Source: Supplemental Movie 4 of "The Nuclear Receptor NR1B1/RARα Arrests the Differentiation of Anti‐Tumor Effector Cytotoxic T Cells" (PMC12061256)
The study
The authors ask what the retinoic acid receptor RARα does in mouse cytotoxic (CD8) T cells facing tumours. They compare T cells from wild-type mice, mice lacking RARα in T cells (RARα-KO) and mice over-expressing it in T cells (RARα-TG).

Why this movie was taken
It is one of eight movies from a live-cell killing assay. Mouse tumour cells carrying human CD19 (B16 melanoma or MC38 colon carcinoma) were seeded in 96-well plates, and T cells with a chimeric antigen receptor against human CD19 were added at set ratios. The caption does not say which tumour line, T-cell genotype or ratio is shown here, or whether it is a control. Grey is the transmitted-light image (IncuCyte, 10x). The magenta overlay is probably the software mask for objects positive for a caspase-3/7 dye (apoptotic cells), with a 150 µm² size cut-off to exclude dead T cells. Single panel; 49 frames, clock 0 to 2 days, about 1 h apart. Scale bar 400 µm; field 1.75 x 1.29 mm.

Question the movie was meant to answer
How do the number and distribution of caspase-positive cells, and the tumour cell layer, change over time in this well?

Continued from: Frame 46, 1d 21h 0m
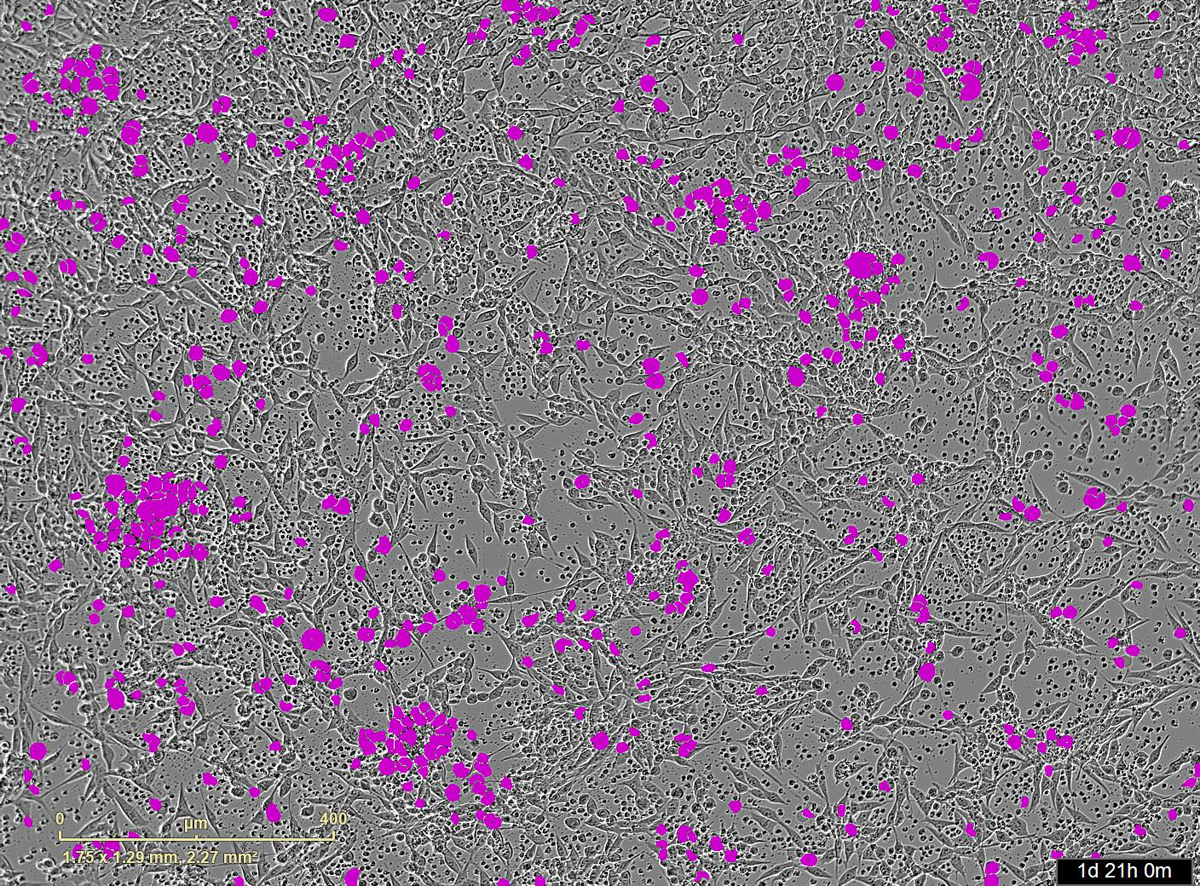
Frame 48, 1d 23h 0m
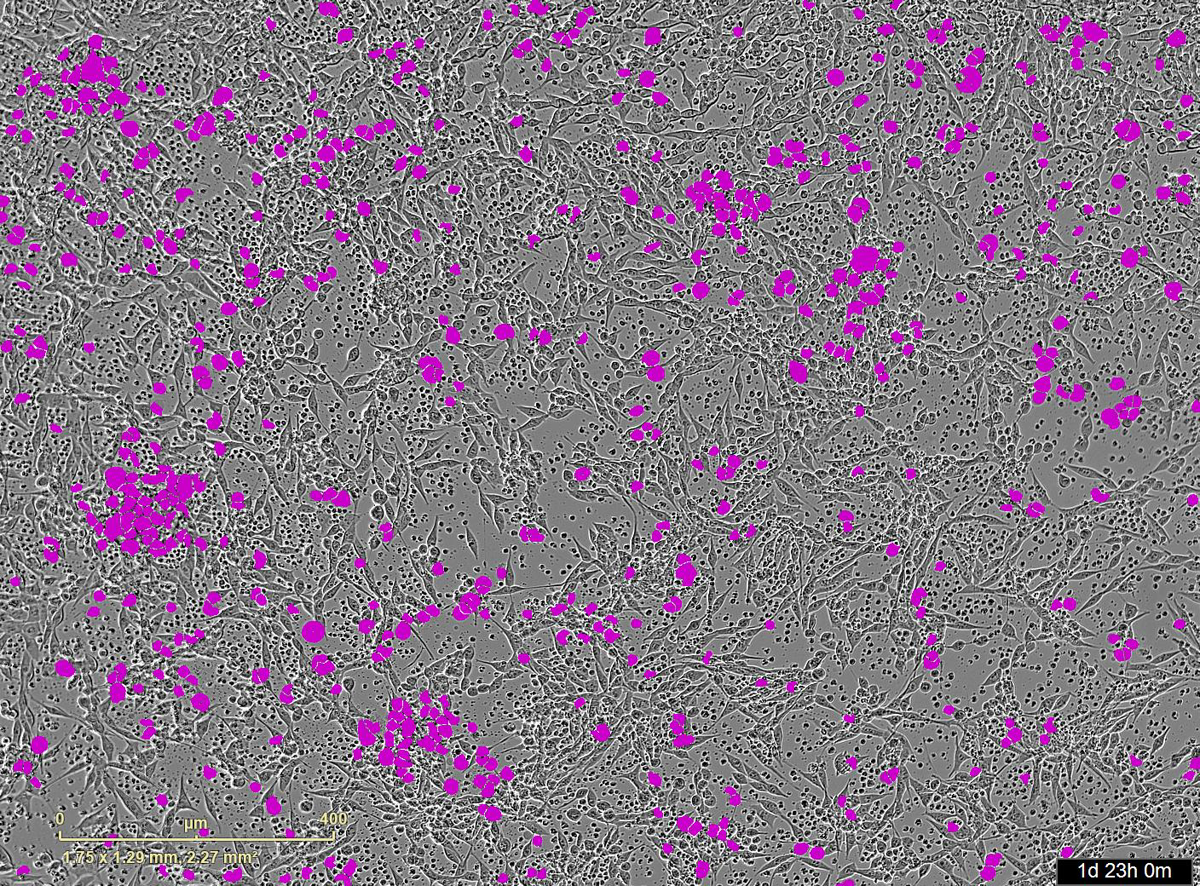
Apoptosis is still rising, to roughly 375 caspase-positive objects, with about half of the added signal among crowded cells on the hot-spot side, all of it in the last hour. The clump in the near upper corner loosens slightly by 22 h, then becomes clearly denser and wider by 23 h. The dense hot-spot clump sends a short trail of marked cells along the crowded strand above it, starting at 22 h. Killing passed between neighbours would fit both, but so would T cells dying as they gather.

At the far-side gap, the notched disc shrinks further to a small arc, supporting break-up or signal loss, while marks enlarge in two nearby groups. A tumour-sized mark also appears above the central-right trail by 22 h and stays, so new deaths replace lost corpses. The fissured disc hardly changes.

Spindle cells remain attached around persistent gaps, so nearly two days of killing have not cleared the layer.

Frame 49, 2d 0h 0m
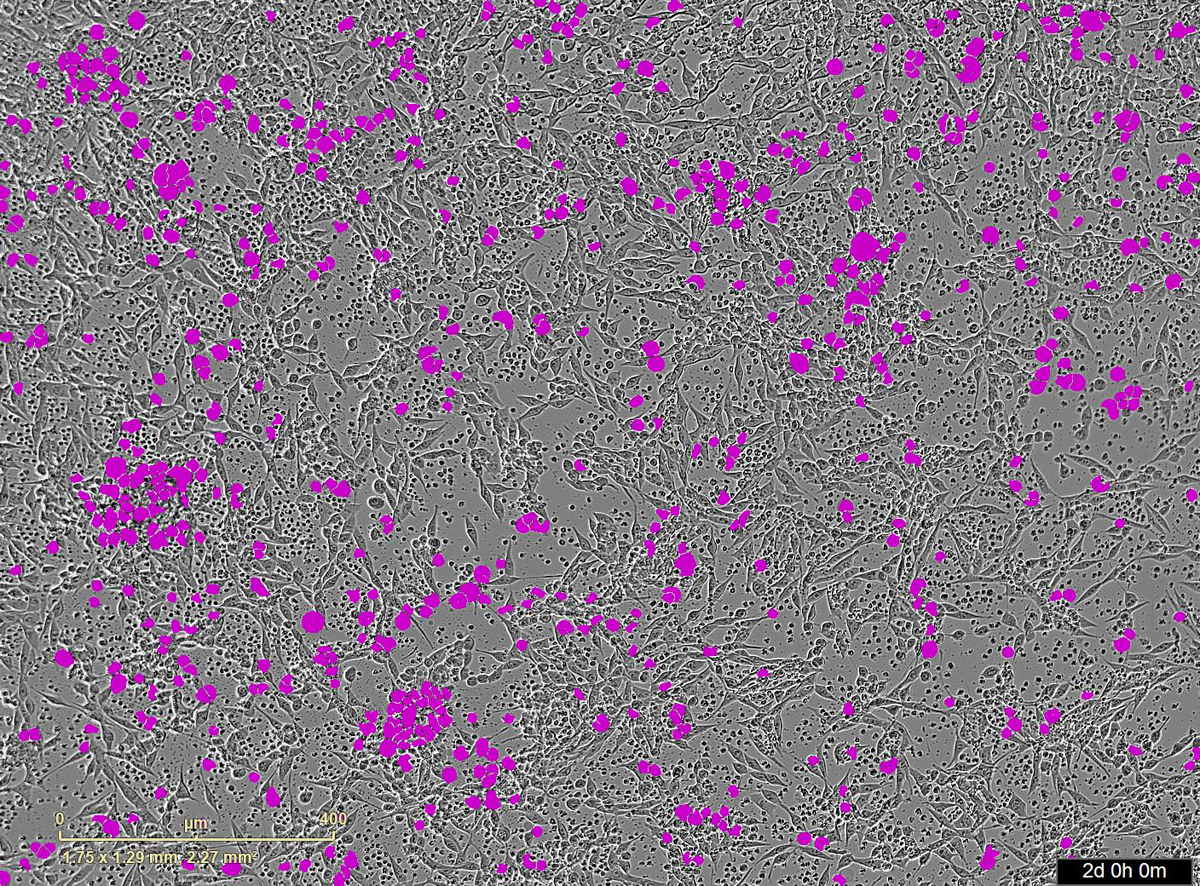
The well ends with apoptosis still creeping up, at roughly 390 caspase-positive objects, its highest count. The clearest change is between the near-upper-corner and hot-spot clumps, where one small mark gives way within an hour to a large, multi-lobed group. Several touching tumour cells may have crossed the caspase threshold almost together after a shared T-cell attack, but a loose clump of dying cells could have drifted in.

Marks also thicken in the crowded strand nearby. The near-upper-corner clump loosens, with little change in how much is marked, and the hot-spot clump becomes slightly less merged. The fissured disc loses part of its mark, consistent with break-up or fading dye.

Attached spindle cells still border open gaps. Over two days, apoptosis rose almost throughout, with short pauses, and became heavy in several clumps, but never cleared the layer. By now a companion well without visible T cells carries about 275 marked objects, with as many tumour-sized marks as here. Much of this late death may therefore come from crowding or exhausted medium, and the share due to CAR killing stays unknown.

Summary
This well sets tumour growth against cell death. CAR T cells should recognise CD19, deliver granzymes and activate caspases in their targets, though no synapse or kill can be resolved here. At 0 h the tumour cells form a sparse, spindle-shaped network with no marked objects, probably before T cells were added. By 1 h thousands of small round cells, almost certainly T cells, lie throughout, a granular clump has appeared on the later hot-spot side, and many tumour cells have briefly rounded up. Caspase-positive objects reach about twenty by 5-6 h, 55 by 12 h, ninety by 18 h, 160 by 24 h, 265 by 1d 7h and 390 by 2d. Short pauses interrupt the rise, but there is no plateau; total marked area roughly doubles after 1d 7h. This is a standing population, in which new deaths run slightly ahead of loss of marks. The tumour layer thickens until about 1d 4h, then gaps stop closing, and a central one looks more open at 1d 11h than at 1d 0h, but the layer never collapses.

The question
The movie answers the descriptive question clearly for apoptosis and partly for the tumour layer. Marked objects rise from none (0 h) to about 160 (1d 0h), 290 (1d 11h) and 390 (2d); merged marks in clumps hide more cells. They are moderately patchy from early on. Later clumps become much denser, as 1d 17h and 2d show best, but the rest of the layer fills in parallel: the five main clumps, about a twelfth of the field, hold roughly a fifth to a quarter of the marked area from 1d 0h to 2d. The layer fills markedly between 0 h and 1d 0h, then persists with open gaps. The movie cannot show RARα's effect, or how much death is CAR-driven, because genotype and ratio are unknown and some small marks may be T cells.

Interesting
1. Early death probably depends on T cells, but late death may not. A companion well without visible T cells (Supplemental Movie 1) has only about 20 marked objects at 24 h, against 160 here. By 2d it has about 275, and its tumour-sized marks equal those here. Its layer also stops filling at about 1d 4h. Crowding or exhausted medium could therefore explain much of the second day. A well with a similar T-cell density (Movie 3) reaches about 600 by 24 h, so this one kills slowly; whether genotype is the reason is unknown. These are single wells. Test: replicate tumour-only and non-CAR T-cell wells, with medium refreshed.

2. Death builds up in lasting foci. The central-right focus, and roughly the lower one near the large body, lie where granular clumps existed at 0 h; the hot-spot clump appeared with the T cells. Clumps may retain T cells and so let sublethal hits add up, as shown for B16 cells in other work (PMC8410835), or their cells may be stressed. The well without T cells becomes just as clustered, so clustering alone is not evidence of T-cell swarming. Test: differently labelled T and tumour cells, with CD19-negative targets.

3. Marks last from an hour or two to most of a day, and some become notched or crescent-shaped. Membrane rupture, corpse break-up or mask thresholding could contribute. Small marks form about 60% of objects at 1d 0h but only about 15% in the well without T cells, so many are probably dying T cells or small tumour fragments. The varied lifetimes are fairly certain; the mechanism is not. Test: raw fluorescence with a T-cell label and a membrane-impermeant dye at shorter intervals.

